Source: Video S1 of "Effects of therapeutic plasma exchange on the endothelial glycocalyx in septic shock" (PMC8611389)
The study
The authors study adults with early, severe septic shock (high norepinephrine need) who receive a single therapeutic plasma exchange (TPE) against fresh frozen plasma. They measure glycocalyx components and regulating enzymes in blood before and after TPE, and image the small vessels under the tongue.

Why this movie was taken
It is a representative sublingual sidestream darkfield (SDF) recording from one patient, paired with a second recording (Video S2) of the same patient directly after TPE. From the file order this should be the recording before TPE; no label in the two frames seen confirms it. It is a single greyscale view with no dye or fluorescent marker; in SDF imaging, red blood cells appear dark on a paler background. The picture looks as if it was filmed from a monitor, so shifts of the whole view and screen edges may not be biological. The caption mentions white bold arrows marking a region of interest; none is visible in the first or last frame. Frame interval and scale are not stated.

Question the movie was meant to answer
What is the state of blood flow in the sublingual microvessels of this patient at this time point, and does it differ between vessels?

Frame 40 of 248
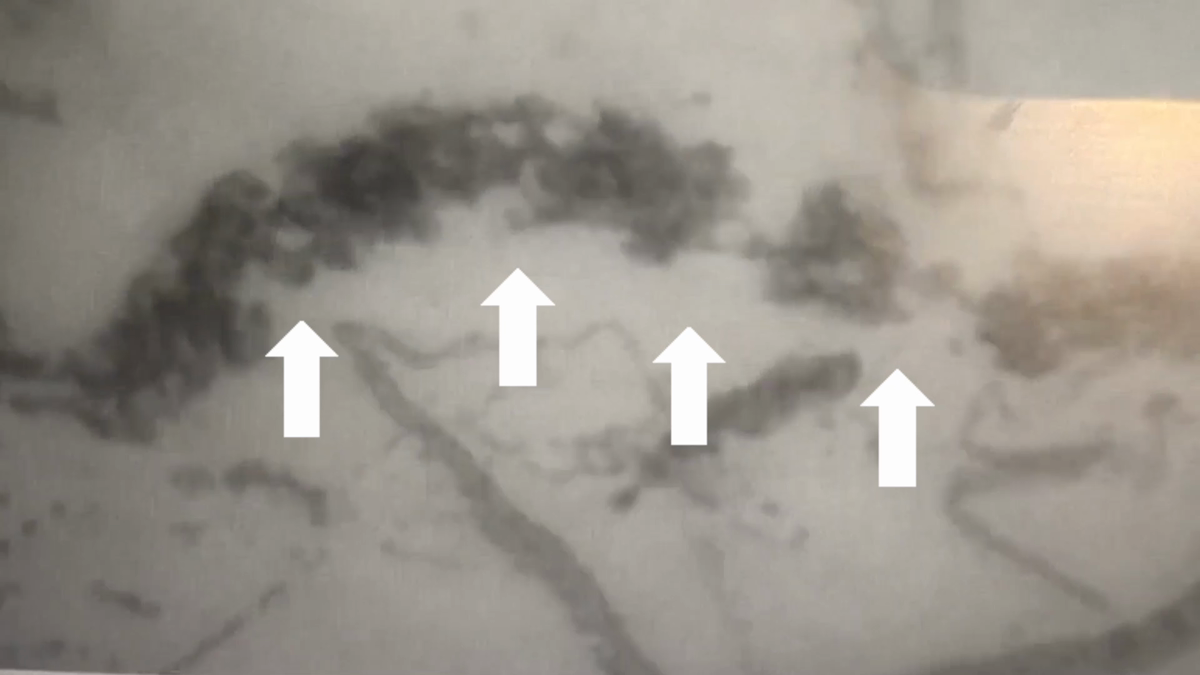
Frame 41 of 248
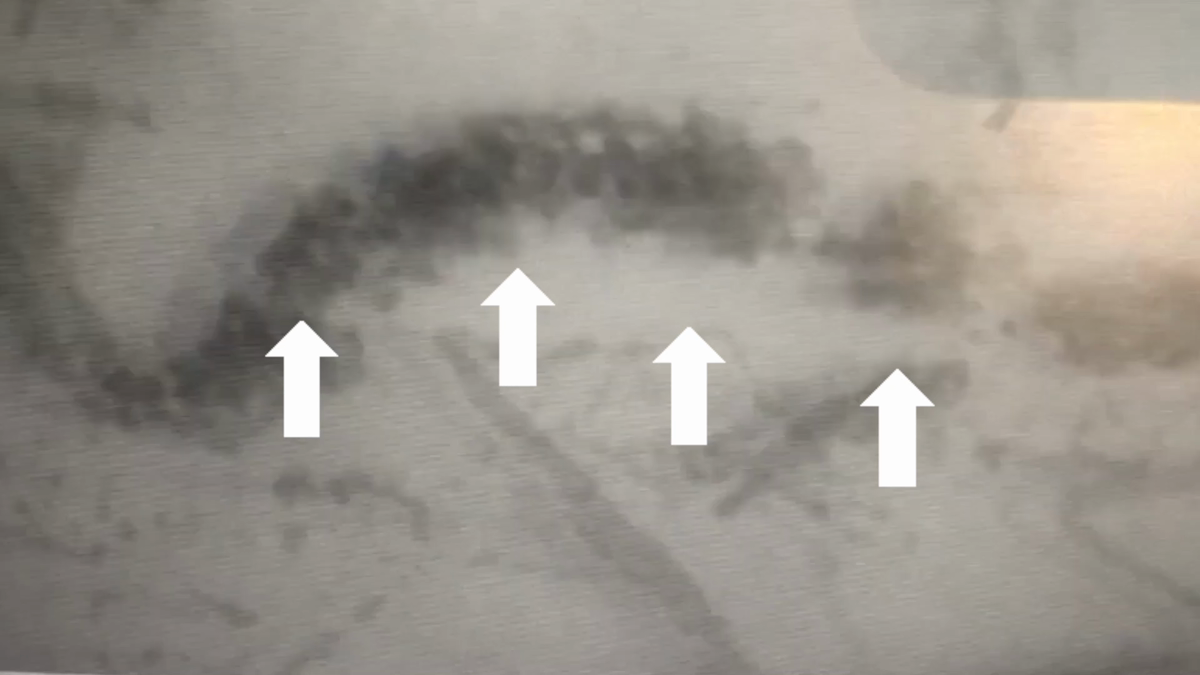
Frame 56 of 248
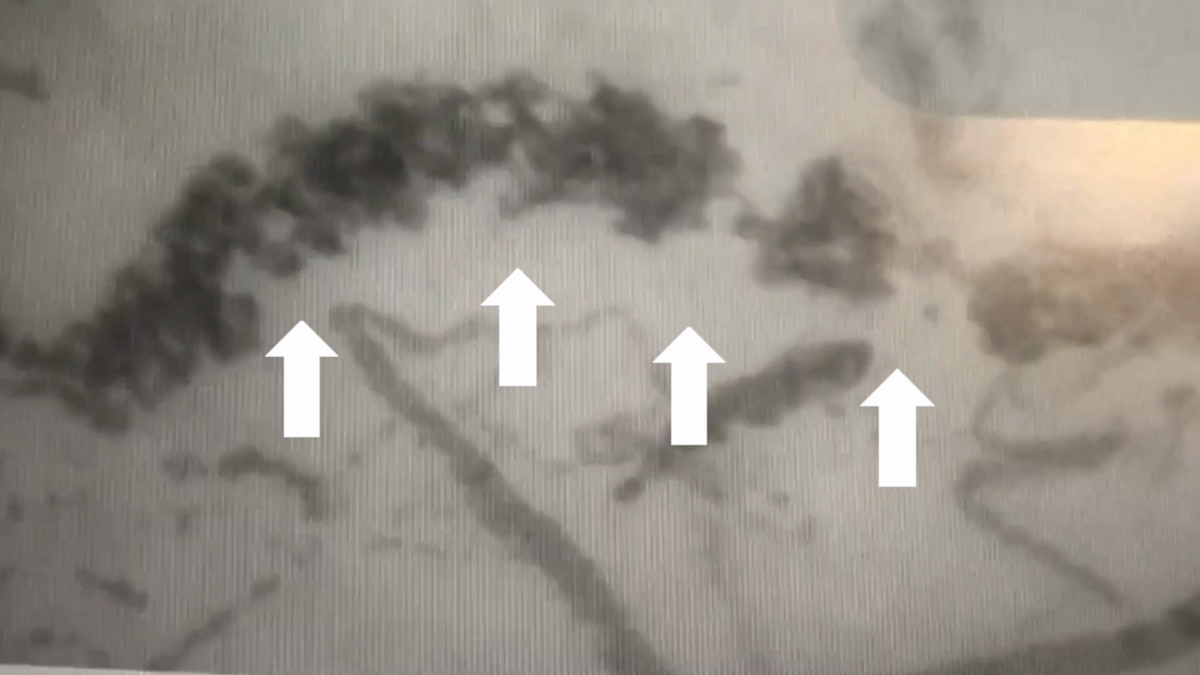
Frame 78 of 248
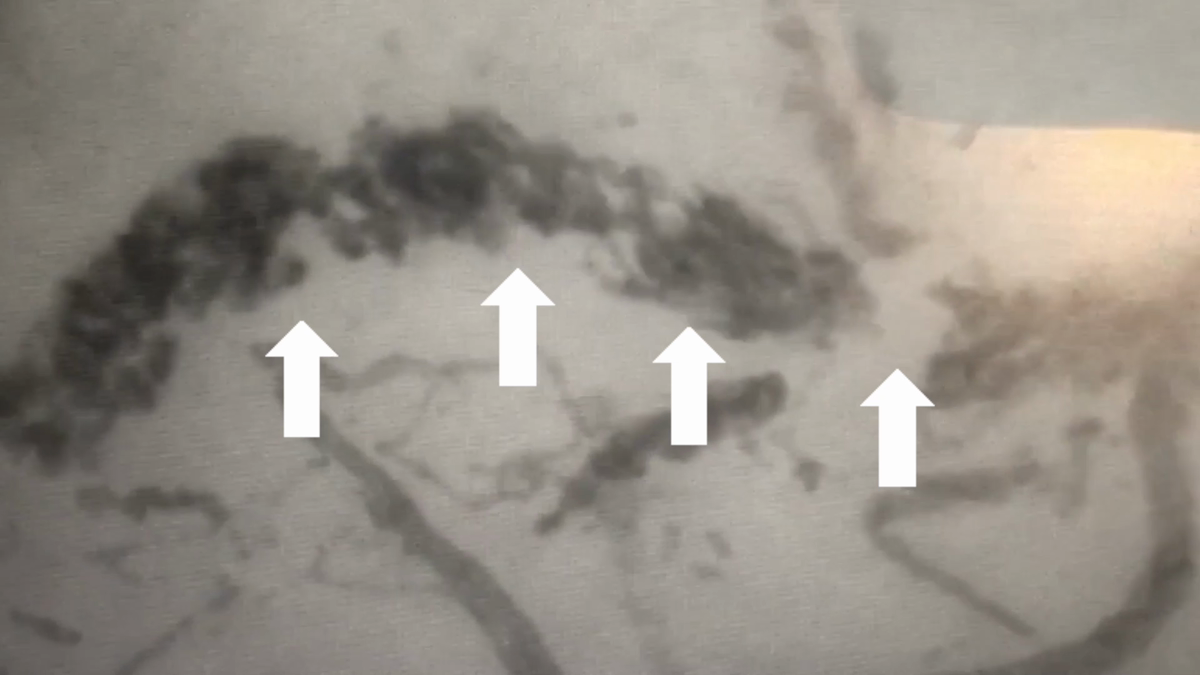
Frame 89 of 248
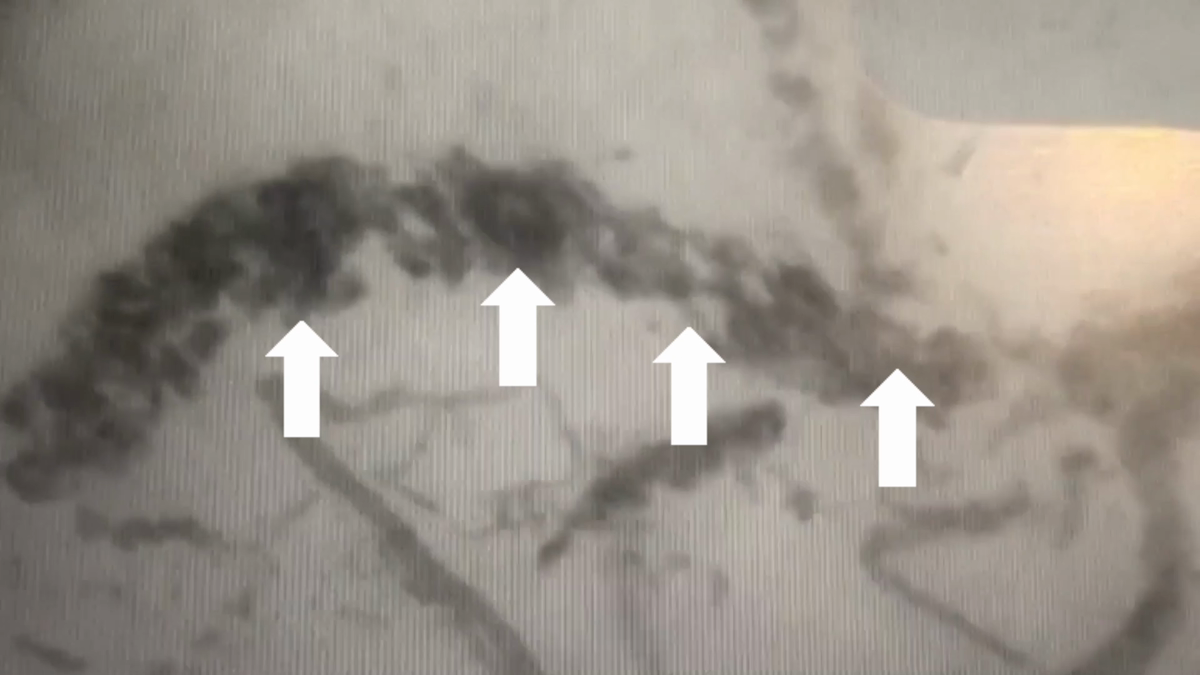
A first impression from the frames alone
Four near-regular reversals, each locked to a downstream tissue slide and followed by a rebound. In the frames, clumps slip upstream at about frames 39-48, 95-105, 153-164 and 218-227. The onsets are 57, 58 and 65 frames apart. Each slip starts with a tissue slide, and as the tissue returns, forward flow briefly exceeds its usual pace and recovers much of the loss. The straight vessel slows or stops too. I infer a shared rhythmic cause, such as breathing that shifts tissue and venous pressure together. If blood is stored in compliant venules during the slip, its release could explain the overshoot. Probe pressure is the main rival.

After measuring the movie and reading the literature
Blood in a tongue venule rhythmically flows backward
Under the tongue of one septic-shock patient, a slow vessel that looks like a venule reversed its flow in four of four tissue slides under the camera; the cause was not tested, but breathing or probe contact disturbing a soft vein, a known kind of artefact, is likeliest.

The cause could not be tested: the movie has no airway pressure, venous pressure or probe-force record. What can be seen is the motion itself, in one vessel of one patient.

The arching vessel carries clumped red cells slowly from left to right, and in 4 of 4 tissue slides the column backs up. I tracked the small vessels beneath the arch, removed tissue motion and unrolled the arch into a kymograph. Slides begin at frames 38, 94, 153 and 216; mid-arch blood retreats 34, 30, 52 and 29 px and turns forward one or two frames after each slide peak.

Parallax cannot be the whole story. A rigid shift should move the steep left limb sideways by 40-57 px; it moved 0.8-9 px, although in the parallax direction each time, so a small share is possible. Transport stays lost after the tissue returns. A stalled side vessel reads within 0.25 px/frame of zero in every slip. The straight vessel reverses in 2 of 4 slips and stops in 2; the upper vessel reverses in 3 of 4.

Two parts of the first reading need correction. Flow after the slip beats the fastest quiet flow in 3 of 4 events, one barely, but recovers only 8-34% of the deficit. The arch is wider at the slide peak in only 1 of 4 events, so local storage of blood is unsupported.

Flow is best fitted by slide speed plus slide position (R2 0.76-0.79). The first term could be mechanical pull or charging of compliant vessels; the second suggests outflow or external pressure while tissue is displaced. Similar slides recur in Video S2, which suggests breathing; 30 per minute holds only if filming was at 30 fps. Against a general venous cause, the one slow S2 vessel I could follow did not reverse in 0 of 2 slides, that is, it kept flowing forward in both; faster vessels alias.

The paper calls this 'almost complete stasis', and its only sublingual figure plots PBR. The kind of event is known: the 2007 consensus warns that probe pressure or tongue contraction makes large venules sluggish, alternating or backflowing. What is left as new is the slide-by-slide measurement in this case.

My verdict: real reversals, correctly seen; probably breathing-driven tissue and probe mechanics on a low-pressure venule, with the mechanism untested. Its weight is cautionary: the vessel chosen to show stasis carries a warning sign of pressure artefact.

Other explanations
Shares overlap, since several can act together.

1. Parallax or registration error as the whole effect (about 5%). Against, 4 of 4 events: a rigid shift should move the left limb 40-57 px across its axis; it moved 0.8-9 px. Lost transport is not regained, and the side vessel does not slip. For: the small limb shifts have the parallax sign in 4 of 4 events at both ends (left -9, -2.2, -0.8, -2.5; right +5, +4.5, +7, +3.2, against 23-33 predicted), so it may contribute up to about a fifth. Tissue strain is 3-8 px, with blur at onset.

2. Kinematic pull: a mobile vessel dragged over a blood column anchored at deeper ends (about 25% as main contributor). For: strong slide-speed term; in S2 the right part of the main vessel appears to speed up opposite to the slide in 2 of 2 slides (-1.7 to -6.4, -3.8 to -7.9), though tracking there is unreliable. Against: flow is near zero at slide peak and the loss persists.

3. Operator probe force alone (about 20%). For: known artefact of identical appearance; force unrecorded. Against: similar spacing and recurrence in S2.

4. Central venous pressure back-transmission alone (about 10%). For: slide-position term. Against: tight lock to local sliding; no pressure record; no reversal in the slow S2 vessel.

5. Local stored blood causing the overshoot (low). Widened in 1 of 4; storage elsewhere untested.

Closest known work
Nearest: PMC2556744 (opened), consensus on microcirculation imaging. SAME: excess or focal probe pressure, or tongue-muscle contraction, can make large venules sluggish, absent, alternating or backflowing; altered large-venule flow suggests a pressure artefact. DIFFERS: qualitative. LEFT AS NEW: in one movie, reversal locked to 4 of 4 tissue slides, with measured back-slip and only 8-34% recovery.

PMC4748457 (opened): guide naming pressure artefact and thin-walled venules as its indicator. DIFFERS: passages read mention no reversal or rhythm.

PMC3750825 (opened): higher CVP associated with poorer sublingual flow in sepsis. SAME: outflow-pressure idea. DIFFERS: static association.

PMC6657098 (opened): GlycoCheck in sepsis, recording after motion, intensity and focus criteria. No reversal in passages read.

PMC3363618 (listing only): meeting abstract of the CVP link.

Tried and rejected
The corner reflection was unusable as a reference; the dark dot replaced it. Quiet-phase spectral peaks near 15 and 4.2 frames might be heartbeat and camera-screen beating, but segments are short and frame rate unknown: no claim. Pattern correlations in side and straight vessels were dropped because missing pixels contaminated them. S2 main-vessel speeds alias, and two local trackers there stuck to fixed features, so they give no verdict. Five searches on venular reversal or respiratory effects found no match; they cover only open papers' titles and abstracts.

